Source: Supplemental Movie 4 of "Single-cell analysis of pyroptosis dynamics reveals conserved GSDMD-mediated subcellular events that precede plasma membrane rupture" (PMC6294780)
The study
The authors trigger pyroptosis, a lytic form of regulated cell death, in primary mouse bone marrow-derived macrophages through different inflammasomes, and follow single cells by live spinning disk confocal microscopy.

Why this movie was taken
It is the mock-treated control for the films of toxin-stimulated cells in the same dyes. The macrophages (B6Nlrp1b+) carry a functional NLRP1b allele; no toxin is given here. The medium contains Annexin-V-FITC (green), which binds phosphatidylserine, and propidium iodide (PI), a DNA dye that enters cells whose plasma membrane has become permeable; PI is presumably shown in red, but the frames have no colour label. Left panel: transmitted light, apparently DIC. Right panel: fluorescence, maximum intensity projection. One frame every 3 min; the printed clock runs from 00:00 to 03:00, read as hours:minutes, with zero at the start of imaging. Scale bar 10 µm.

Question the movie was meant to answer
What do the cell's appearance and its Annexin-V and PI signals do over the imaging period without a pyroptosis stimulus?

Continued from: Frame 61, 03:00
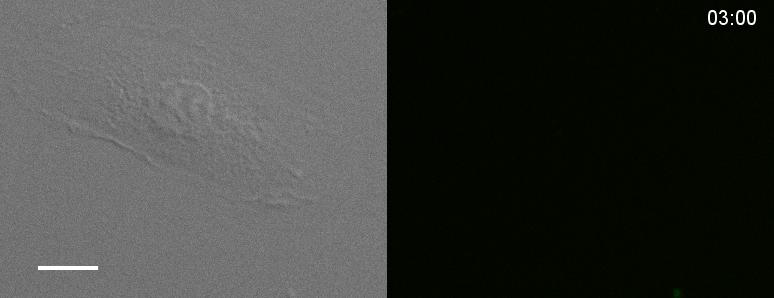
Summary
An unstimulated macrophage keeps its membrane sealed and its phosphatidylserine inside while its actin cortex continually rebuilds the edge. In other work, toxin cleavage of NLRP1B leads to degradation of its N-terminal part and release of the active C-terminal fragment [PMC7857732], then caspase-1 activation and gasdermin D pores; without toxin, that pathway should stay off.

From 00:00 to 00:27 the cell ruffled mainly at one end. By 00:36 its former tail had opened into a second lamella, and for the rest of the movie protrusion passed between the two poles and along the flanks, often within 3–9 min. Branched actin and myosin II probably drive this, but neither was labelled. Long ridges rose and fell at 01:27 and 03:00. The nucleus ended roughly 12 µm from its start in the frame, but this is not proven migration. Once a fixed particle comes into view (02:12 onward), apparent nuclear swings of nearly 7 µm shrink to about 2 µm relative to it, so the cell rebuilds its edge almost in place. Earlier nuclear shifts have no landmark. A faint Annexin-V-channel speck moved among the granules. The cell never rounded, ballooned or collapsed.

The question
Without a stimulus, this macrophage stays spread, actively ruffling and intact for three hours. Its surface shows no Annexin-V rim and its nucleus no PI at 00:00, 00:36, 01:27, 01:57 or 03:00, nor in the frames between. The only Annexin-V-channel signals are a weak speck over the cell (clear at 00:36 and 01:27, fading later) and particles mostly outside it.

The paper's toxin-treated film in the same dyes shows what a positive cell looks like. There, Annexin-V first lights many puncta over the granular region (01:09–01:15), the surface labels and PI enters the nucleus from 01:21, and the nucleus rounds into a sharp sphere while the cell stays spread. A flat, attached cell is therefore weak evidence against pyroptosis; the missing Annexin-V, PI and nuclear rounding are the strong evidence. The movie answers clearly for this cell. It shows only one (the legend calls it representative of 25), has no PI-positive cell of its own, and signals below detection could be missed. The result is consistent with autoinhibited NLRP1b but does not show NLRP1b's state.

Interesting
1. The cell shifts protrusion repeatedly between poles and flanks (00:36–00:54, 01:27–01:57). This could reflect competition for actin or membrane tension. The switching is certain, the mechanism a guess. Test: image F-actin and Rac activity every few seconds, with a chemotactic gradient or Arp2/3 inhibition.

2. An Annexin-V-channel speck shuttles by several micrometres, sometimes against the nucleus (00:57–01:45), so stage drift cannot explain it. It may be an endosome carrying probe taken up by macropinocytosis, though autofluorescence or a surface particle could look similar. Unlike the early puncta of the toxin-treated cell, it is there from the start, does not multiply and fades. I am moderately confident it is cell-associated, less so that it is internal. Test: omit Annexin-V, add fluorescent dextran and a lysosome marker, and depolymerise microtubules.

3. Large protrusive swings barely move the body: the nucleus stays within about 2 µm of one place from 02:12 to 03:00, with small steps at 02:48 and 02:57 that may be real. Opposing fronts or firm adhesions may cancel the net pull. Confidence is moderate for the stillness, low for its cause. Test: use fiducial beads from the start, traction microscopy, labelled adhesions and myosin II inhibition.

